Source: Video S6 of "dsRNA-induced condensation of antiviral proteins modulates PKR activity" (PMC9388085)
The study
The authors transfect human cells with the synthetic double-stranded RNA poly(I:C) and image where the dsRNA sensor kinase PKR is in the cell, relative to cytoplasmic RNA-protein granules. Active PKR phosphorylates eIF2α, which represses translation.

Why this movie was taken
It belongs to live imaging of A549 cells (human lung line) lacking endogenous PKR and RNase L, with mApple-PKR and GFP-G3BP1 stably introduced, transfected with 500 ng/mL poly(I:C). G3BP1 is a stress granule marker; stress granules are used as a readout of translation repression. Single panel, one cell in view. Green is presumably GFP-G3BP1 and magenta mApple-PKR; the colours are not stated for this file. The printed clock runs from 0.0 to 100.0 min over 41 frames, about 2.5 min apart; whether 0 is the moment of transfection is not stated. Scale bar length is not stated for the movie (10 µm in the related figure).

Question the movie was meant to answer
How do the distributions of PKR and G3BP1 in the cell change over time after dsRNA is added, and how do the two relate to each other?

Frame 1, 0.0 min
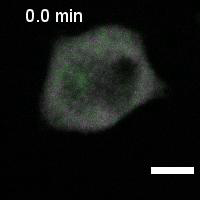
This A549 cell still appears to be in its unstressed state, with its dsRNA sensor and its stress granule scaffold both dissolved in the cytosol. PKR is normally an inactive monomer. Long dsRNA such as poly(I:C) lets several PKR molecules bind side by side, dimerize and autophosphorylate, and active PKR then phosphorylates eIF2α, which starves ribosomes of initiator tRNA. As polysomes run off, the exposed mRNA is bound by G3BP1, which condenses with it into stress granules, so GFP-G3BP1 foci serve as an indirect readout of translational arrest. Because endogenous PKR is absent, mApple-PKR is the cell's only PKR; without RNase L, activated dsRNA sensing cannot trigger the widespread mRNA decay that, in other work, prevents PKR-dependent stress granules (PMC7008361).

Here mApple-PKR and GFP-G3BP1 overlap through the cytoplasm and are weaker in a broad central area. Its darkest part, near the cell's pointed side, is probably the nucleus; the rest keeps about three quarters of the cytoplasmic G3BP1 signal, too much for a nucleus that excludes both proteins, so it is probably organelle-rich cytoplasm. Neither protein forms compact foci. GFP-G3BP1 is slightly stronger in a diffuse patch on the far side of this area, too faint and blurred to call a granule. Poly(I:C) has probably not yet engaged enough PKR to act, though modest activation without clustering would look the same. The test is whether PKR and G3BP1 condense, in what order, and whether together.

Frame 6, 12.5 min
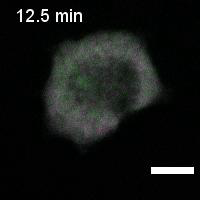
Neither the sensor nor the scaffold has condensed yet: mApple-PKR and GFP-G3BP1 stay dissolved and overlapping through the cytoplasm, so the cell shows no sign of a stress-granule-forming translational arrest. The diffuse GFP-G3BP1 patch keeps its place in the dim central area without sharpening or brightening, which argues against a growing granule. mApple-PKR is at times slightly favoured along the cell's lower edge, but this is diffuse and fluctuates, so it is not evidence of PKR gathering on dsRNA.

What does change is cell shape. The margin nearest the probable nucleus draws inward from about 5 min, leaving a notch with little cytoplasm between nucleus and edge, while the neighbouring lobe pushes outward into a small point. This is probably ordinary actin-driven retraction and protrusion, though a transfection effect cannot be excluded. Poly(I:C) may still be entering or escaping endosomes, or engaging too little PKR to form visible clusters.

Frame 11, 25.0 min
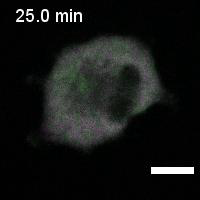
Neither PKR nor G3BP1 has condensed by 25 min: both remain dissolved and overlapping through the cytoplasm, so there is still no sign of stress granule assembly. The faint GFP-G3BP1 patch fluctuates but stays broad and has no mApple-PKR counterpart, unlike a granule that is recruiting mRNA and growing.

The nucleus now comes into view. From about 17.5–20 min, the side of the dim central region nearest the notch darkens into an elongated, sharper-edged zone that largely excludes both proteins, while the rest keeps intermediate signal. Other cells of this study, filmed with the same markers, have one comparably empty, rounded space, sometimes two-lobed, with dimmer cytoplasm holding a G3BP1 patch beside it. That makes the dark zone the likely nucleus and the patch a juxtanuclear one, although there is no DNA marker. The boundary probably sharpens because the nucleus settles into the focal plane.

The cell is also spreading: its outline covers about 10% more area than at the start. The lobe below the notch advances partly around the nucleus, making the notch shallower, and faint peripheral projections appear on the opposite side. This is probably actin-driven remodelling, with no demonstrated link to dsRNA sensing.

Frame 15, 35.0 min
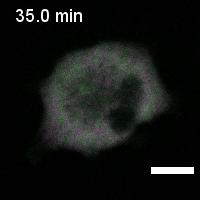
Translation still shows no stress-granule sign of arrest: mApple-PKR and GFP-G3BP1 stay dissolved and overlapping through the cytoplasm. GFP-G3BP1 is slightly favoured in the pointed lobe beside the notch from about 30 min, but this enrichment is broad and soft-edged, so it is not yet a granule. The older G3BP1 patch persists without growing.

The nucleus now resolves into two rounded, touching lobes. The lobe nearer the notch becomes rounder and darker from about 30 min and lies close to the margin, leaving only a thin rim of cytoplasm by 35 min. A two-lobed nucleus that excludes both proteins fits best, because other cells of this study show the same form; vacuoles swollen by lipid-mediated uptake of poly(I:C) remain possible without a DNA marker, but neither protein collects at the edges to suggest them. The intermediate-signal region alongside is then cytoplasm crowded with organelles. The cell keeps spreading, to about 14% above its starting area, and a tapering process lengthens from the side away from the notch.

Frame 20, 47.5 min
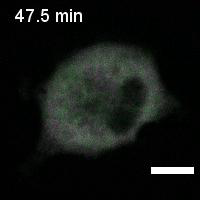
Neither protein has begun to condense by 47.5 min, so the cell still shows no granule-based sign of translational arrest. The older GFP-G3BP1 patch loses its distinct outline by about 40 min and blends into a broad, mottled G3BP1-favoured area on the same side of the cell. Signal that disperses like this was probably a local cytoplasmic variation rather than a granule nucleus. The slight G3BP1 enrichment in the pointed lobe also stays soft-edged. The mApple-PKR contribution looks somewhat weaker by the end, but bleaching could explain that, and nothing shows PKR gathering on dsRNA.

The nuclear lobes shift in definition: the one farther from the notch becomes rounder and darker by 45 min, while the other loses its crisp outline, and by 47.5 min they read as one continuous, two-lobed space. Continuity fits a single lobed nucleus; small changes in focus or tilt could alter the outlines. The cell goes on flattening or spreading, its outline now about 18% larger than at the start, and the process on the side away from the notch reaches farther out. This probably continues the earlier actin-driven remodelling.

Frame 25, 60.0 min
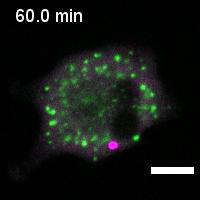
PKR now engages what is probably dsRNA freshly exposed to the cytosol, and translational arrest probably follows within minutes. mApple-PKR first appears as one intense cluster at 50 min, in the thin cytoplasm between the nucleus and the margin. It forms, or enters focus, within 2.5 min, which would fit poly(I:C) escaping an endosome and binding many PKR molecules at once. Dissolved PKR falls by about a tenth, but dissolved G3BP1 falls nearly as much, so this does not show recruitment.

G3BP1 stays dissolved through 52.5 min, then condenses into many small foci throughout the cytoplasm by 55 min, no brighter beside the PKR cluster than far from it. A single PKR site with a cell-wide response suggests that active PKR, or phosphorylated eIF2α, spreads by diffusion. By 60 min the granules are about as many but roughly twice as large, and brighter, while dissolved G3BP1 falls by about a third from 52.5 min: they grow mainly by drawing in dissolved protein.

The assemblies stay distinct: stress granules show at most a slight PKR excess, which image compression could produce, and a granule touching the PKR cluster does not merge with it, though saturation could hide weak G3BP1 there. Most granules ring the nucleus and the dimmer, organelle-rich cytoplasm beside it.

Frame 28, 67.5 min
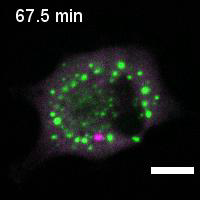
The arrest persists, and the stress granules are now coarsening: GFP-G3BP1 is concentrating into larger and rounder bodies, with only a small fall in their number so far. Neighbours along the side opposite the notch join into an elongated body by 62.5 min that rounds up by 67.5 min, and a touching pair at the upper edge at 65 min is one granule by 67.5 min. This is liquid-like fusion, though growth from dissolved G3BP1 probably contributes. Granules also leave the outer cytoplasm and gather around the central region, perhaps by microtubule-based transport.

The PKR cluster moves inward, away from the margin, by about half a scale-bar length between 60 and 62.5 min, so it is a mobile body rather than one anchored at the edge. Its total signal falls by only about a seventh from 60 to 67.5 min, which bleaching or focus could explain, so PKR appears to stay on its dsRNA. A pale overlap at 65 min suggests brief G3BP1 contact, yet by 67.5 min the cluster sits between granules without mixing.

Small G3BP1 foci also lie over the intermediate-signal region, as expected if this is cytoplasm beside the nucleus, while the darkest space remains nearly free of them.

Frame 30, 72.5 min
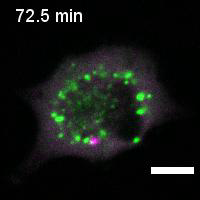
The cell holds its stress granules, so translation is probably still repressed, and the granules keep coarsening as they draw inward: they number about 40 at 67.5 min but under 30 by 72.5 min, and the typical granule is distinctly larger. The large GFP-G3BP1 granule at the upper edge moves toward the central region by 70 min, then joins a neighbour in an elongated body by 72.5 min. Beside the nucleus, two granules separate at 70 min become one elongated body. Neither has rounded up, so fusion is probably incomplete, or the granules only overlap in projection. The cell margin barely moves, so the inward shift is not cell shrinkage; microtubule-based transport remains a guess.

The PKR cluster swings outward by 70 min, then returns to abut a granule. A pale seam at their contact suggests limited mixing or optical overlap, while most of each body stays distinct. mApple-PKR is bright again at 70 min before looking smaller and weaker at 72.5 min, so its signal fluctuates rather than declining steadily, as changes in focus would produce.

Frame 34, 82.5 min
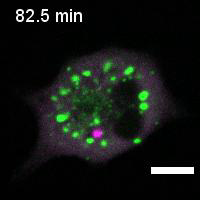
The cell maintains both assemblies, so PKR activity and translational arrest probably continue, although stress granules can outlast the signal that built them. Coarsening has slowed: the cell keeps about 30 granules of steady typical size from 75 to 82.5 min, although individual contacts go on. The pair opposite the notch joins into one elongated body by 75 min that shortens by 77.5 min but is still oblong at 82.5 min, slower to relax than the fusion seen earlier on that side. A granule beside the nucleus appears to absorb its small neighbour. The two large granules there still touch as distinct bodies from 80 to 82.5 min, so contact does not always bring quick fusion. The elongated upper body resolves into a main granule and a separate focus at 75 min, so the joining I suggested was probably projection overlap or brief contact.

The PKR cluster is bright and compact again by 75 min and moves inward by 77.5 min, so its weakness at 72.5 min was transient, perhaps a focus effect. Granules surround it, yet none visibly mixes with it, consistent with PKR held on dsRNA in a separate assembly. The inward gathering of granules has stalled, and faint G3BP1 foci appear in the outer cytoplasm.

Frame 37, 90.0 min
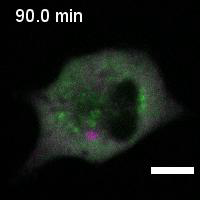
The cell abruptly dissolves most of its stress granules, probably because translation is restarting. Most large granules persist at 87.5 min, though several are smaller or dimmer and dissolved GFP-G3BP1 is starting to rise; by 90 min nearly all have gone and dissolved G3BP1 refills the cytoplasm. That refilling, with the cell outline intact, argues for disassembly rather than focus loss. Only soft remnants survive, mainly near the PKR cluster and as a smear replacing the touching pair. In other work, GADD34 induced during the arrest is proposed to restart translation and disassemble granules periodically (PMC7008361); with PP1 it dephosphorylates eIF2α, a likely cause here, but untested.

The PKR cluster weakens before the granules go: its signal begins to fall at 85 min and is less than half its 82.5 min level by 87.5 min, then persists at 90 min. Declining PKR activity could therefore have come first, but the cluster may simply have moved out of focus, and dissolved PKR does not clearly rise. Either way the cluster does not depend on intact stress granules, and its presence is not enough to maintain them: PKR activity may have fallen, or phosphatase may now outpace it.

The darkest space now forms one smooth oval, which supports its reading as the nucleus.

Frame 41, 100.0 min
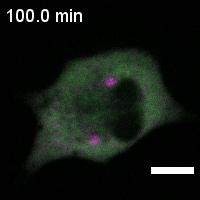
The cell completes stress granule disassembly, so translation has probably resumed, although mRNA can also remain repressed without visible granules. By 92.5 min the GFP-G3BP1 remnants are gone except for one faint focus in the central region, which fades by 97.5 min, leaving G3BP1 dissolved throughout the cytoplasm at about its starting level. The original PKR cluster stays in place, brightening at 95 min and dimming again by 97.5 min, so PKR remains assembled, probably on dsRNA, without holding granules together. Swings this fast are more likely focus than PKR turnover. Its location alone therefore does not report how strongly eIF2α is phosphorylated.

At 100 min a second compact mApple-PKR cluster appears beside the upper end of the nucleus. Its sudden arrival, well over a scale-bar length from the first cluster, fits another poly(I:C) release from an endosome, though it could have moved into focus. G3BP1 shows no response yet. The first wave of granules followed its PKR cluster by about 5 min, and in another cell of this study granules returned about 3 min after a second cluster formed. The movie ends too soon to show whether this one starts a second arrest or whether phosphatase activity blunts it.

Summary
PKR senses double-stranded RNA by dimerizing on it and activating itself. Active PKR phosphorylates eIF2α and blocks initiation, and G3BP1 condenses with the mRNA released from polysomes into stress granules.

In this A549 cell, mApple-PKR and GFP-G3BP1 stay dissolved in the cytoplasm until 47.5 min while the cell spreads and a probably two-lobed nucleus that excludes both comes into view. One compact PKR cluster appears at 50 min, probably on poly(I:C) newly exposed to the cytosol. G3BP1 is still dissolved at 52.5 min but forms many small granules across the cytoplasm by 55 min, implying translational arrest. The granules first enlarge without becoming fewer (55–60 min), then drop from about 44 to under 30 by 72.5 min, partly by fusion, as they gather inward; number and size then hold steady to 82.5 min. The PKR cluster moves among them without visibly mixing, and dims from 85 min. Some granules shrink or dim by 87.5 min, most are gone by 90 min, and dissolved G3BP1 recovers, probably because translation restarts. The PKR cluster outlasts them, and a second appears at 100 min.

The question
The movie answers the question clearly for this cell's distributions, assuming the presumed channel assignment. Both proteins start diffuse (0–47.5 min). PKR gathers into one cluster (50 min) before G3BP1 forms many granules (55 min). The two assemblies remain largely separate even when close (60, 82.5 min), and the PKR cluster persists after the granules dissolve (90–100 min). PKR clustering therefore does not require visible stress granules. Three other cells of the study show the same order, with lags of about 2.5 to 10 min, and separate PKR clusters and G3BP1 granules have been reported in another human cell line (PMC9086502).

How the two are causally linked is answered only partly. The order fits PKR driving arrest, but dsRNA, PKR activity, phosphorylated eIF2α and translation are not imaged. Weak PKR in granules, and weak G3BP1 in the PKR cluster, cannot be excluded.

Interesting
1. One visible PKR cluster precedes a cell-wide granule response. Active PKR or phosphorylated eIF2α may spread by diffusion, or unclustered PKR may do the work; in other work eIF2α is not recruited to PKR clusters and disrupting them raises its phosphorylation (PMC9086502). Granules here are no brighter near the cluster, but in companion movies the first granules arise on its side of the cell, which fits a signal spreading outward faster than 2.5 min frames resolve. The order is secure within one focal plane; the mechanism is a guess. Labelled poly(I:C), faster volumetric imaging and an eIF2α phosphorylation stain would test it.

2. Most granules across the cell dissolve within about 2.5 min (87.5–90 min) while PKR stays clustered, and another cell of the study does the same within about 3 min. This suggests a threshold-like fall in eIF2α phosphorylation, by phosphatase action or declining PKR activity inside the cluster. The cluster lost over half its signal just before (82.5–87.5 min), but it also fluctuates later, so focus may explain that. The dissolution is clear; its cause is not. A live translation reporter, GADD34 loss and staining for phosphorylated PKR would separate these.

3. A second PKR cluster appears at 100 min, far from the first, with no granules yet. It could be another dsRNA release, but one frame cannot exclude movement into focus. In another cell of the study a second cluster was followed within about 3 min by a second wave of granules, while the first cluster was still present; that cell could respond again, and new dsRNA rather than old clusters may set the timing. Longer volumetric imaging with labelled poly(I:C) and an endosome-damage marker such as galectin would test this.

